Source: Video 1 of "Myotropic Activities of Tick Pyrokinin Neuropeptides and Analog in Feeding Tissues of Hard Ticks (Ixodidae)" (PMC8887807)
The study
The authors test tick pyrokinin (PK) neuropeptides and a synthetic PK analog on feeding tissues of two hard tick species.

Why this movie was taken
It shows one unfed adult female Ixodes scapularis (3-4 months old), cut open dorsally to expose the pharynx-esophagus; midgut, tracheae, reproductive tissue and synganglion were removed. The tick is pinned in 100 µl saline. Colour stereomicroscope view, no fluorescent marker. Single panel; labels read "saline" at the start and "PK analog (10 µM)", "same tick", at the end. The analog is PK-PEG8 (MS[PEG8]-YFTPRLa). In the 10 µM assay, tissue was filmed for 1 min after 3 min in peptide; the clip's playback speed and any cuts are not stated. No scale bar or clock.

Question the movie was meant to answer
Does movement of the exposed feeding tissue differ between saline and the PK analog, and where?

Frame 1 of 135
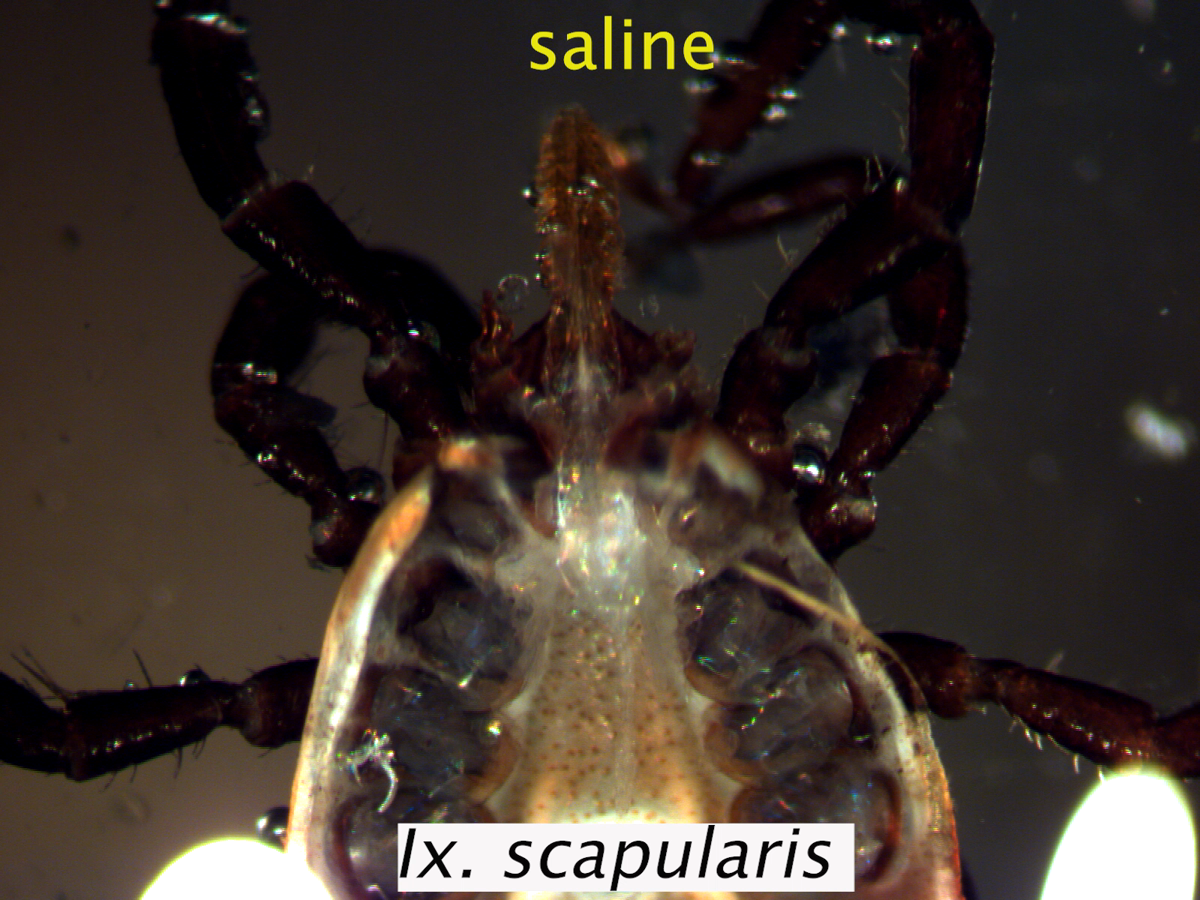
This female tick has been reduced to her feeding pump. The barbed hypostome projects forward from the capitulum. Behind it a glistening mass, probably the rear of the pharynx, lies on the midline, and a much thinner translucent tube, probably the esophagus, runs back from it over the bare ventral body wall. In Ixodes ricinus, dilator muscles pull the pharynx open to suck in blood; when a valve at its entrance has closed and the lateral dilators relax, the pharynx squeezes the meal into the esophagus, which passes through the synganglion to the midgut (PMC6957509). Saliva leaves by the same mouthparts, so sucking and salivation alternate.

That coordination normally depends on the synganglion, which is removed here along with the midgut. Movement that remains must come from the muscle itself or from surviving peripheral nerve endings. Pyrokinins share a C-terminal FXPRL-amide core and act on a G protein-coupled receptor; in many insects they stimulate visceral muscle, though one inhibits the mosquito ileum (PMC7255104). The PK analog carries this core, so it tests whether such a receptor can drive the feeding tissue without central input.

In saline, the preparation is at its peptide-free baseline. Translucent tissue, probably leg muscle, still fills the coxal cavities on both sides. One frame cannot show whether anything is contracting; the next frames must establish that baseline.

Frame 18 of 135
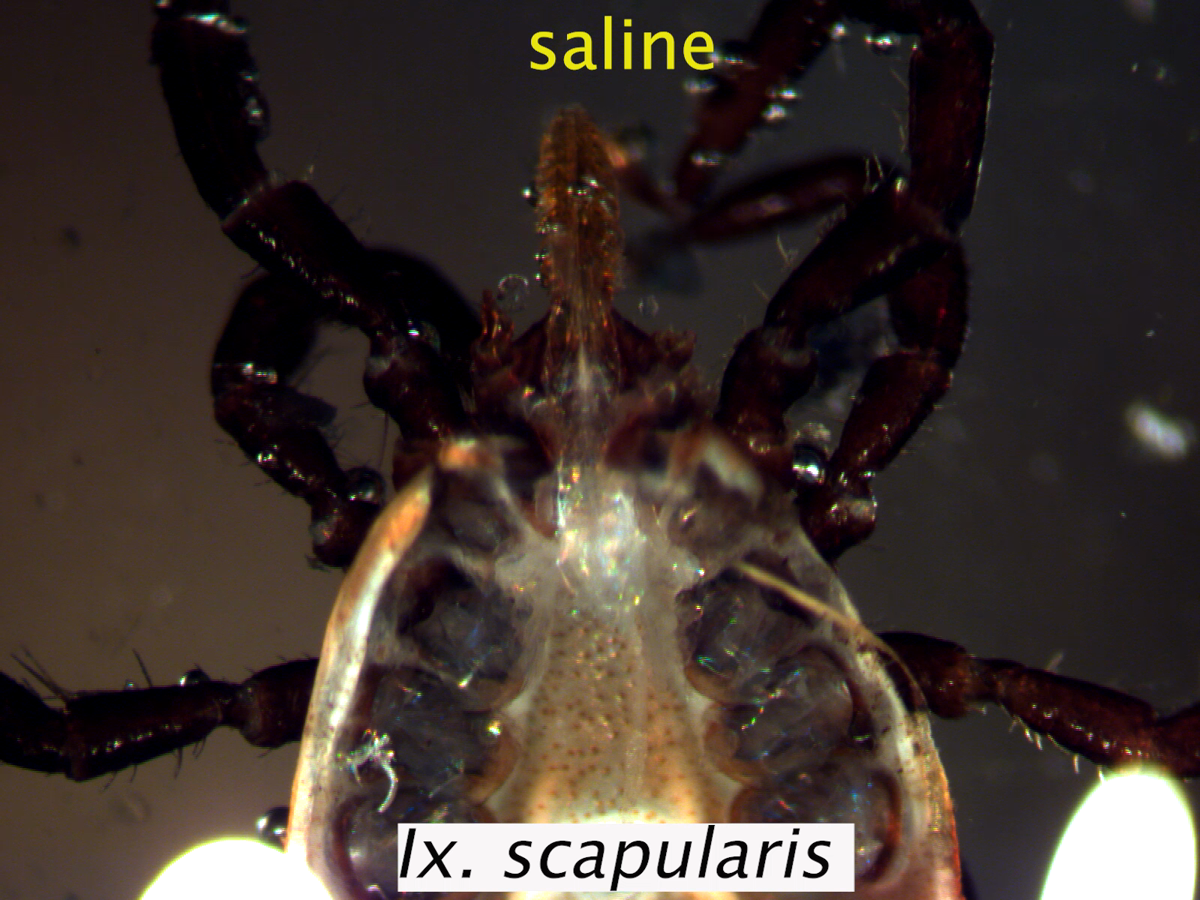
The esophagus is already active in saline, while the pharynx rests. The thin tube twice swings sideways by roughly its own width over the ventral body wall: once around frames 6-10, returning to near its resting line, and again at frame 18, when it jumps across within a single frame. It moves along most of its visible length at once. The glistening pharyngeal tissue behind the capitulum, the hypostome and the tissue in the coxal cavities hold still, so the preparation itself is not shifting.

An abrupt swing followed by return suggests a brief contraction that pulls on a loose tube. Longitudinal fibres in the esophageal wall could do this, driven by the muscle itself or by surviving nerve endings, since the synganglion is gone; a tug from attached tissue out of view is also possible. Particles drift slowly and steadily in the fluid, which fits poorly with such sudden, reversible swings. The muscle is therefore probably alive and able to contract. The pharynx, which does the sucking, shows no matching activity, as might be expected when its motor command has been removed.

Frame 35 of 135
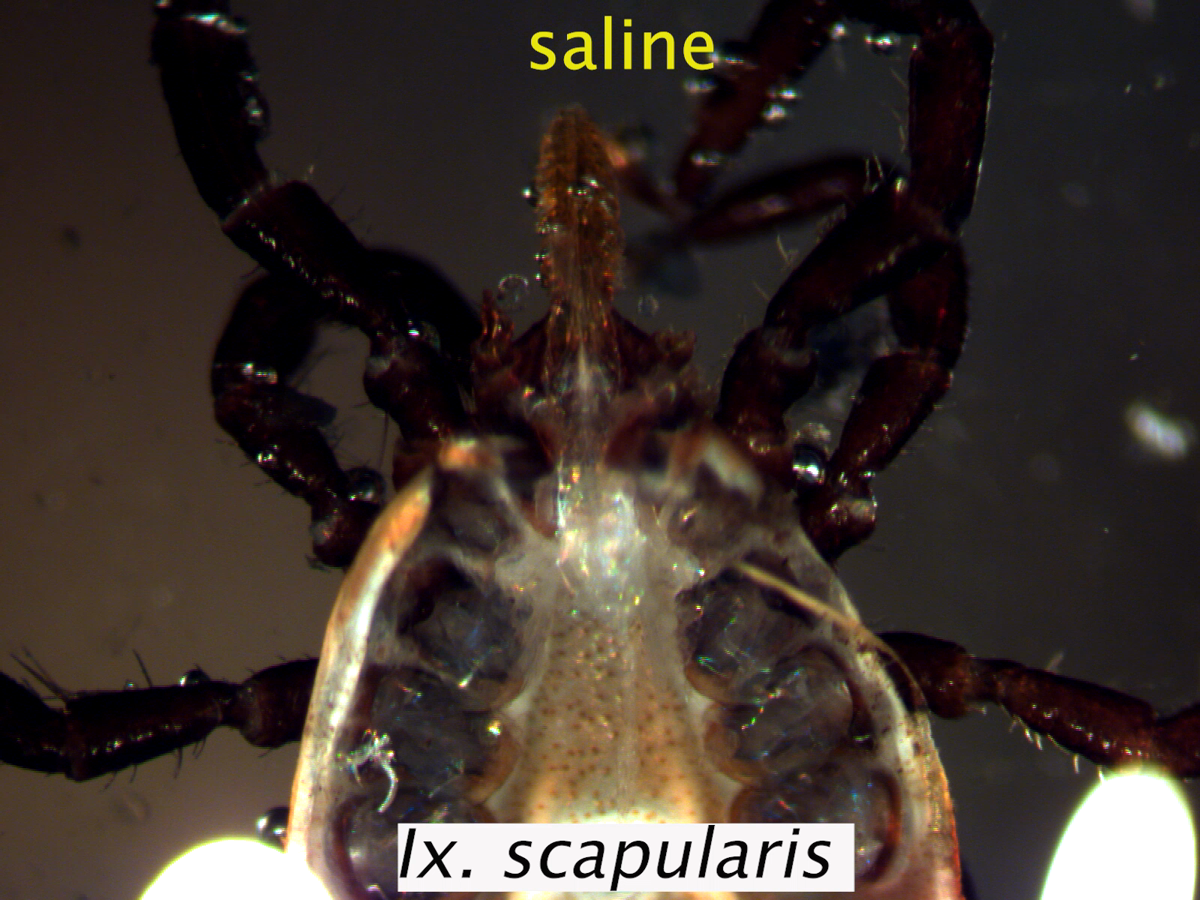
The esophagus relaxes from its swing and then goes through a quieter spell. The tube is nearly back at its resting line by frame 21, shifts only slightly for some ten frames, and then makes a smaller, briefer swing to the same side at frame 33, with little left by frame 35. The pharyngeal tissue behind the capitulum, the hypostome and the tissue in the coxal cavities still do not move.

The gaps between swings are unequal, so the esophagus appears to twitch sporadically rather than follow a regular rhythm. Each return to nearly the same position fits contraction and relaxation better than passive drift. The pharynx keeps its shape throughout, so this esophageal activity does not recruit the pump in front of it. Fast movements hidden inside the capitulum remain possible, and the clip's real duration is unknown, so no rate per minute can be given.

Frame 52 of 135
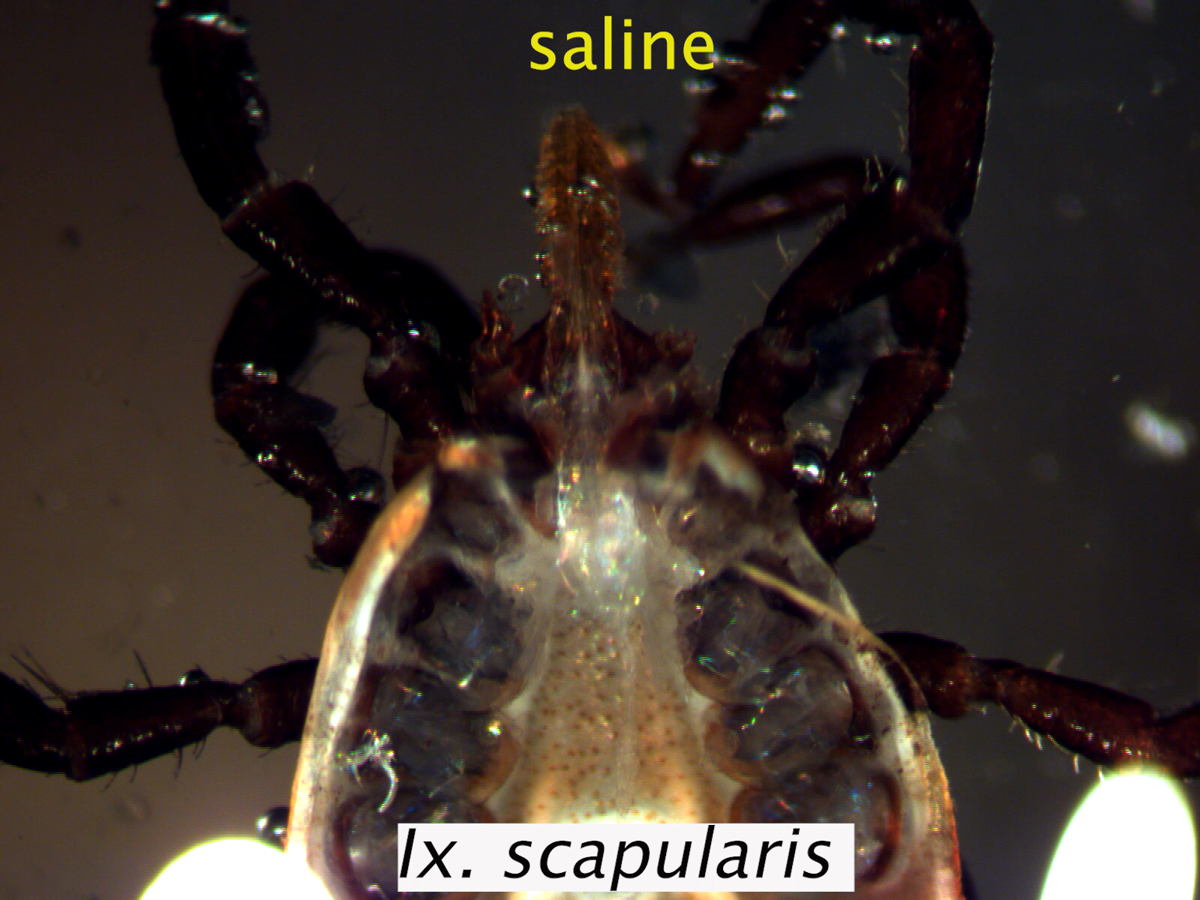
The esophagus contracts strongly once more in saline and then falls quiet. Around frames 39-42 the tube swings sideways by about its own width, as far as in the earlier large swings, then drops back within a frame or two and settles slowly to its resting line by frame 52. The pharyngeal tissue behind the capitulum, the hypostome and the coxal tissue stay still.

The baseline is therefore mixed: occasional, irregular swings of the esophagus, four clear ones so far, beside a pharynx that shows no visible movement. The esophagus does not appear to need the synganglion to move, whereas the pharynx may wait for a command or may have been weakened by dissection. For the PK analog, new movement of the pharynx would be the clearest departure from baseline. Movement of the esophagus alone would not be enough, unless it became more frequent or larger.

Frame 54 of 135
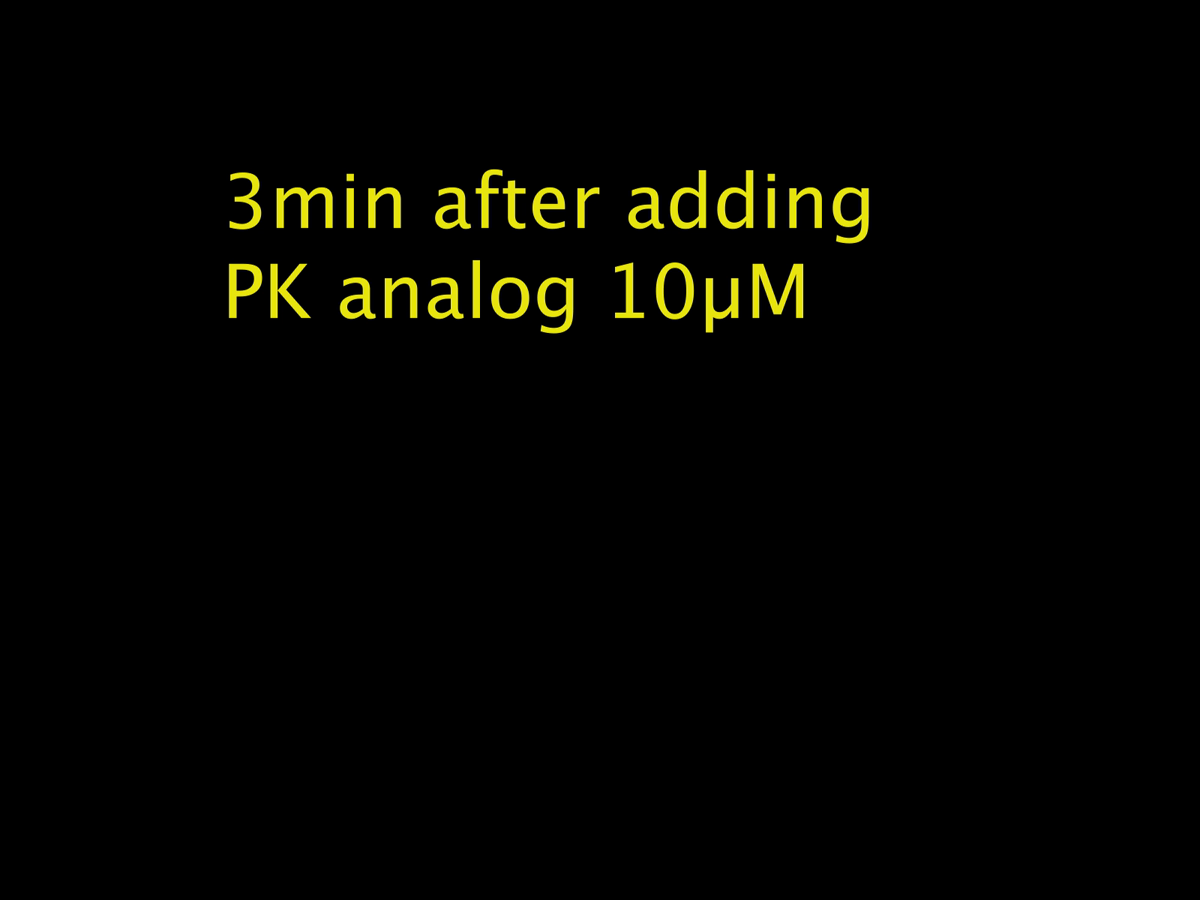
The feeding tissue has now been bathed in 10 µM PK analog for three minutes, but the movie cuts from the saline baseline to a title card, so the muscle's first response, if any, goes unseen. The saline record ends with the esophagus at rest between its occasional swings and the pharynx still.

During those minutes the peptide should diffuse into the opened pharynx-esophagus. Its FXPRL-amide end can then engage any pyrokinin receptor there, while the PEG group probably helps protect it from peptidases. In other systems pyrokinin receptors usually signal through Gq and raise intracellular calcium, which in muscle could trigger contraction directly. Receptors on surviving nerve endings could instead act by releasing transmitter.

The gap means the next frames cannot give the latency of a response, and an early, short-lived contraction could already be over. They can show whether the muscle is active after three minutes, and where.

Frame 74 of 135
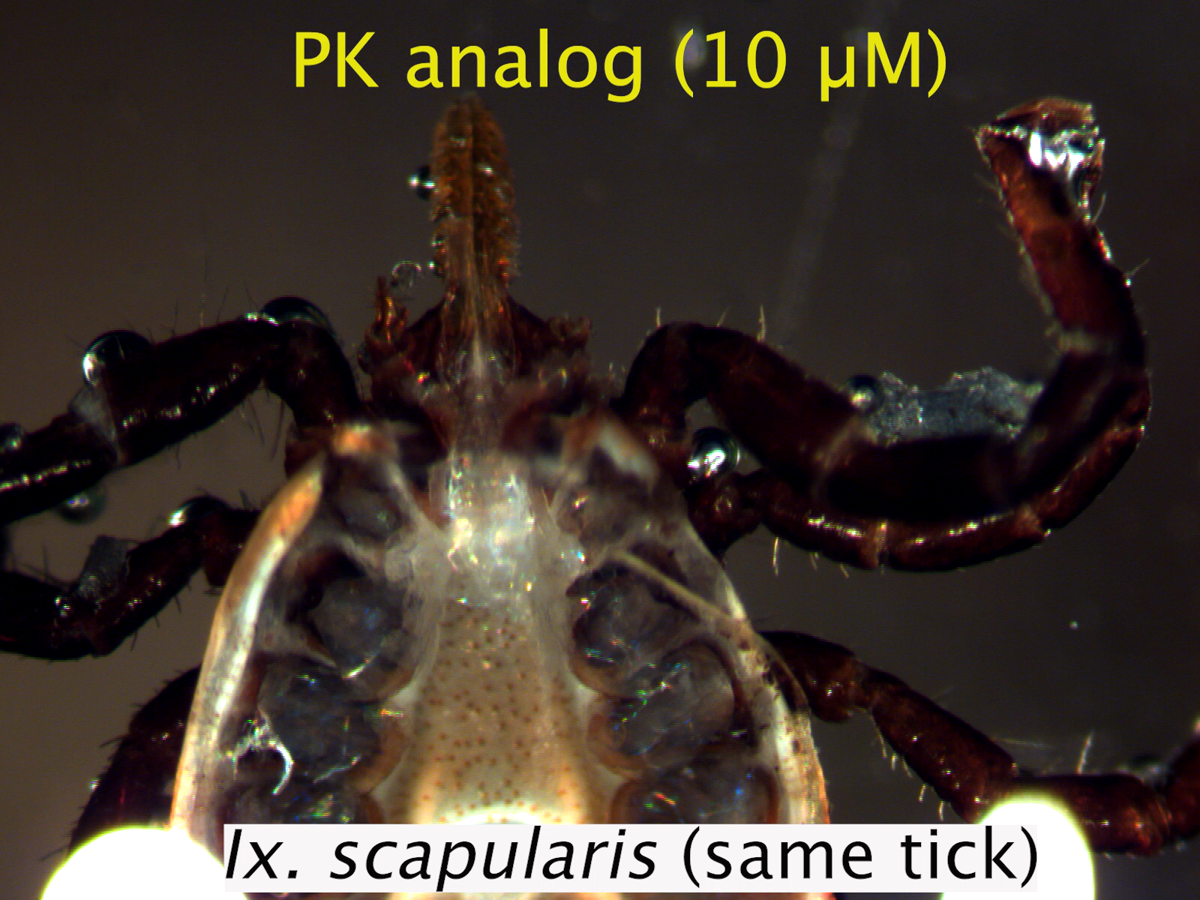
The feeding tissue is now being watched under the PK analog, and after at least three minutes of exposure it has not collapsed into an obvious, lasting contracture. The glistening pharyngeal tissue still runs back from the base of the capitulum, and the thin esophagus still continues from it over the ventral body wall. The esophagus lies about one tube width to the side of its saline resting line, and the front legs have changed posture. Handling during the solution change could have moved both; a response during the unseen minutes is also possible.

One view cannot show rhythmic activity, because repeated calcium rises would make the muscle contract and relax in turn. The test is whether the pharynx, still in saline, now moves, and whether the esophagus swings more often. The coxal tissue on either side offers an internal comparison: movement confined to the midline would point to the feeding muscle, whereas movement everywhere would suggest general excitation or shifting of the preparation.

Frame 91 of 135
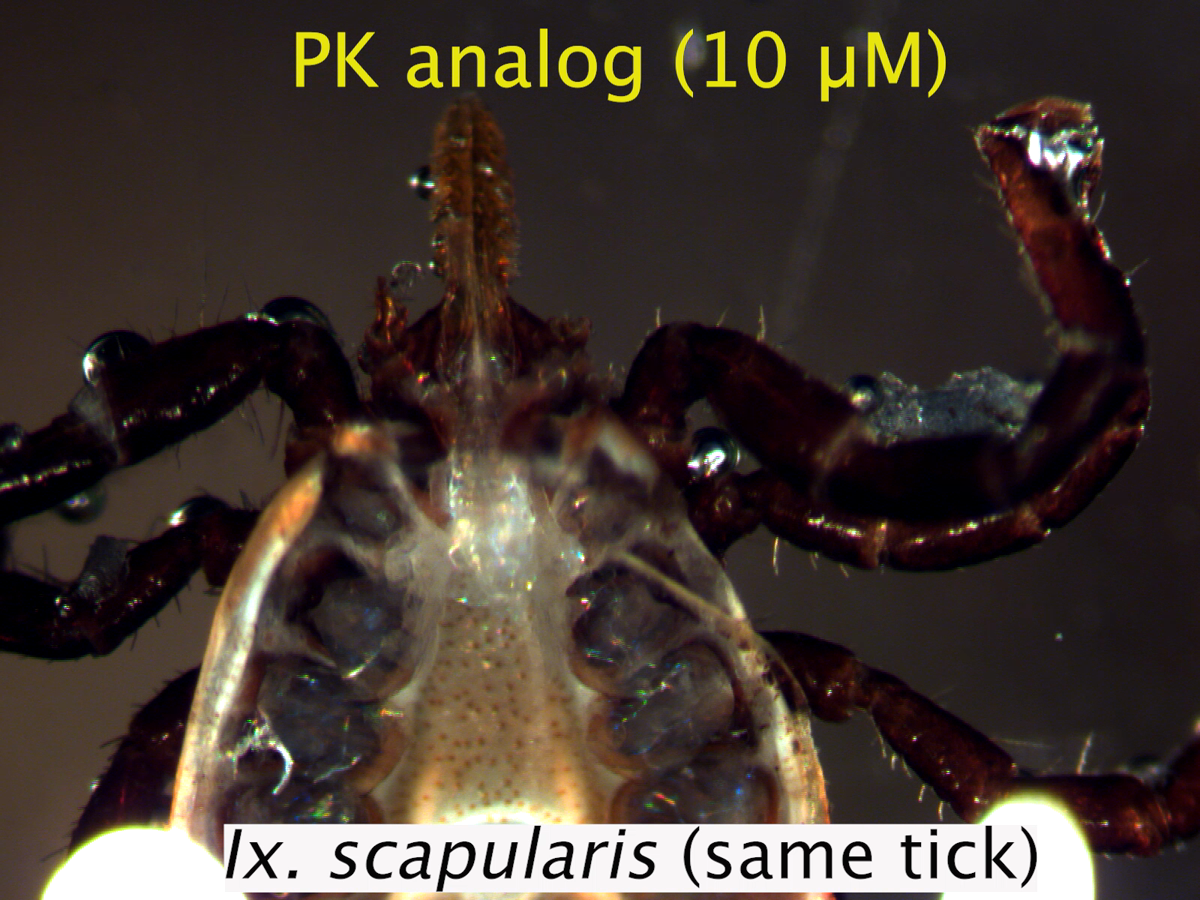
The pharynx, motionless in saline, now moves from frame to frame under the PK analog. Bright bands inside the tissue behind the capitulum shift sideways, reverse and change shape again and again, by up to about half the width of the esophagus, while its front stays anchored at the capitulum. The esophagus swings too, to one side by frame 84 and back by frame 88. The coxal tissue, body wall and hypostome hold still, so the movement is local to the feeding tissue.

Contraction is the best reading: landmarks in the tissue are displaced and recover, not merely glinting differently. A speck drifts slowly beside the legs, but particles drifted at a similar pace in saline without the pharynx stirring. If pyrokinin receptors are driving this, repeated brief calcium rises in the muscle, or transmitter from surviving nerve endings, could produce it. The tissue neither shortens lastingly nor shows an open-and-shut stroke of the lumen, so it may be flexing without the order needed for sucking.

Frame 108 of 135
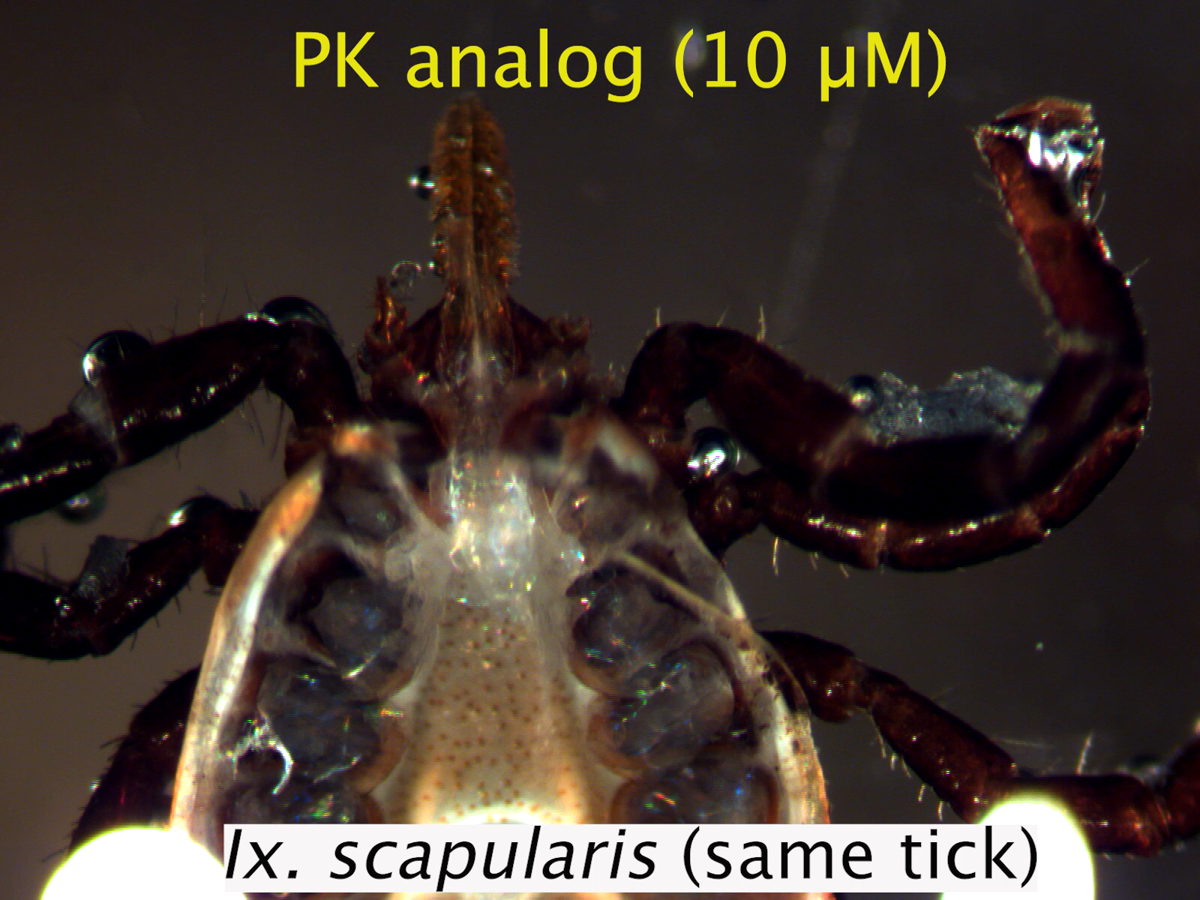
The pharynx keeps contracting under the PK analog. Its inner bands shift and recover throughout this stretch, with a sharp displacement near frame 93, and no lasting pause appears. The esophagus swings back and forth as well, out near frames 98, 102-104 and 108, and back near frames 96 and 106. The hypostome, coxal tissue and body wall do not move with them.

The persistence argues against a single twitch left over from the solution change. The two parts move together only loosely, so separate groups of fibres may be firing, with the pharynx perhaps also tugging on the tube behind it. The still coxal tissue argues against general excitation of the leg muscles. The movement changes greatly from one frame to the next, so the real contraction rate may be faster than the frames can follow. Ordered sucking, with the lumen opening and then closing, still cannot be made out.

